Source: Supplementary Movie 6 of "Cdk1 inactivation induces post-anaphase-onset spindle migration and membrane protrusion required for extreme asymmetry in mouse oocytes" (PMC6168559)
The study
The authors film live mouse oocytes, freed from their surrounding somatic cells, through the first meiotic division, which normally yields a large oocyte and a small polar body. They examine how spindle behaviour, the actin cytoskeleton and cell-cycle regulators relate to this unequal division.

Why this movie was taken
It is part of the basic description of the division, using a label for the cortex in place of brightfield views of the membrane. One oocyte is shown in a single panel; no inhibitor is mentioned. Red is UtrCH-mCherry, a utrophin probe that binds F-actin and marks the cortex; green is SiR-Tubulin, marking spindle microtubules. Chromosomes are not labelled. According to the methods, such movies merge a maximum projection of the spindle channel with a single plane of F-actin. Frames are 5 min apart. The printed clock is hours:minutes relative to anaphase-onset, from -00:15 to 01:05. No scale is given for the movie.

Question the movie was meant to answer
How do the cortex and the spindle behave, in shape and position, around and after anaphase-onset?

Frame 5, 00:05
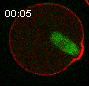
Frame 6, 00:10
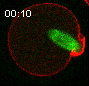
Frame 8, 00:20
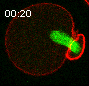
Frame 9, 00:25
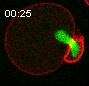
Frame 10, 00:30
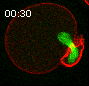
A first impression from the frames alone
The oocyte body recoils while the spindle stays almost still in the field. Seen: the neighbouring F-actin edge keeps its place, so it serves as a rough landmark. Against it, the far side of the oocyte retreats from the division site by roughly 5% of a cell diameter between 00:05 and 00:20. The outer spindle pole, the spindle centre and the polar body's outer edge hardly move. The inner pole moves clearly outward only around 00:20 to 00:25. Much of the 'outward spindle movement' measured against the cell body could therefore be the cell moving back around a stationary spindle. Inference: the zona, unlabelled here, may block outward extension, so forming the polar body displaces the oocyte backwards. Alternatively, cortical contraction pulls the cell body back over the spindle. Either reading would change how spindle advance is attributed to a propelling force. Drift of this one oocyte is a simple alternative, although the coincidence with protrusion argues somewhat against it.

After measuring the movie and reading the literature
Egg body backs away as polar body forms
In four of four mouse eggs examined while budding off a polar body, the main egg body shifted backwards as the bud began; in the egg of this movie the shift was about 8% of its width, so at first the spindle's 'advance', measured from the egg's rear wall, was mostly the wall moving away.

When a mouse oocyte makes its first polar body, the source paper says the spindle migrates outward after anaphase-onset and pushes out the cortex. Its ruler is the rear membrane: displacement is the growing gap between rear pole and rear of the cell. The first reader asked whether that rear wall is moving.

The test that would settle the cause, zona-free against zona-intact oocytes with cytoplasmic tracers, cannot be run on these movies. What can be seen is motion.

In the main oocyte the far cortex is steady before anaphase, retreats 5.7 px (8% of a diameter) from 00:00 to 00:20, then stops, at constant fitted radius. The outermost F-actin on the bud side stays within about 1 px. The outline lengthens, so drift is not the answer, and the neighbour's cortex barely moves. From 00:05 to 00:20 both poles and the spindle centre move about 0.5 px or less along the axis. Pole-to-membrane distance still grows from 41.5 to 44.3 px, all from wall motion. From anaphase-onset to 00:25 the wall gives 5.7 of 7.0 px; to 00:30, 5.9 of 10.8 px (arithmetic on). This share was worked out in one oocyte.

Several measurements go against a broad reading. The spindle jumps 7.6 px sideways between 00:00 and 00:05. The published stills of this oocyte suggest about 2 px of outward advance. Body retreat occurs in 4 of 4 protrusion oocytes and not in the metaphase control, but a held outer edge in only 2 of 4: in Movies 2 and 3 the front first moves back as well. A spindle that stays still throughout was seen in 0 of 3 other movies. In Movie 2 the chromosome midpoint moves out 5.5 px by frame 10, as much as the body retreats; in Movie 3 the spindle travels 22 px outward after being carried back. Movie 31 shifts at anaphase with no polar-body protrusion.

The main oocyte sits in a close-fitting zona, so a cap with little room, displacing the body behind it, remains my first choice at even odds. Contraction is a serious rival and may act too. Either way, forces inside a cell act between spindle and cytoplasm, so an internal driver is not ruled out. The choice of reference frame mainly affects field-based speeds, as in the group's later paper. The retreat is real and not described in the passages read, but it is mechanically unsurprising.

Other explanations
(a) Cortical contraction or rounding moves the body (about 30%). For: front and rear both retreat in Movies 2 and 3; Movie 3 deforms strongly; Movie 31 shifts at anaphase without protrusion; the paper reports 5.3 µm A-P diameter reduction. Against: constant far-side radius in the main movie through frame 9. Can act together with the zona.
(b) Rolling or slipping in the zona (about 15% as main cause). For: sideways jump of spindle and actin-rich cortex. Against: rolling a sphere does not lengthen its outline.
(c) Stage or crop drift (under 5%). Against: neighbour 0.2 px; lengthening; Movie 3 surroundings within about 1 px in most frames, Movie 2 upper-right patch within 1 px. Movie 2 lower-left patch was noisy (up to 2 px). Movie 4's 1.5-2.5 px drift over 8 h is shared by its surroundings.
(d) Centre-of-mass conservation alone: too small by rough inference (about 0.4 px).
(e) Single-plane actin versus projected spindle: may bias positions, does not explain a timed retreat.

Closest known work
Nearest opened: PMC6168559 (source): same division, pole-to-membrane distance and A-P shrinkage; does not separate wall motion from spindle motion. PMC7341875 (same group, passages read): same cell-frame distances plus Imaris 3D tracking of spindle speed, 8-fold rise after anaphase-onset; no body retreat in the passages read. PMC3179692 (passages read): second polar body in zona-free eggs, so a zona is not needed for extrusion; body displacement not found in those passages. PMC8448345 and PMC3690527: search openings only. Left as new: the fixed-landmark measurement that the body retreats at protrusion onset (4 of 4 oocytes) and its share of the early pole-to-membrane distance in one oocyte.

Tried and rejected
Movie 3 zona box and granule tracking gave low correlations: granules seem to move back with the body, a visual lead only, which if true means the spindle does move through cytoplasm (the reader's own refutation test, not completed). Granule centroid and outline filling failed after frame 3 of Movie 3, so only frames 2-3 supports are used. First Movie 2 corner patches included the cell edge and were discarded, redone in a check. Movie 2 outer edge after frame 8 is confounded by the clock. Movie 31 circle fits after frame 7 are unreliable. Movie 25 spindle segmentation failed at frame 7 (length 19 px), so frames 6 and 8 are compared. The clipped corner centroid of a check was replaced by a band fit with shift control. Only four literature queries.

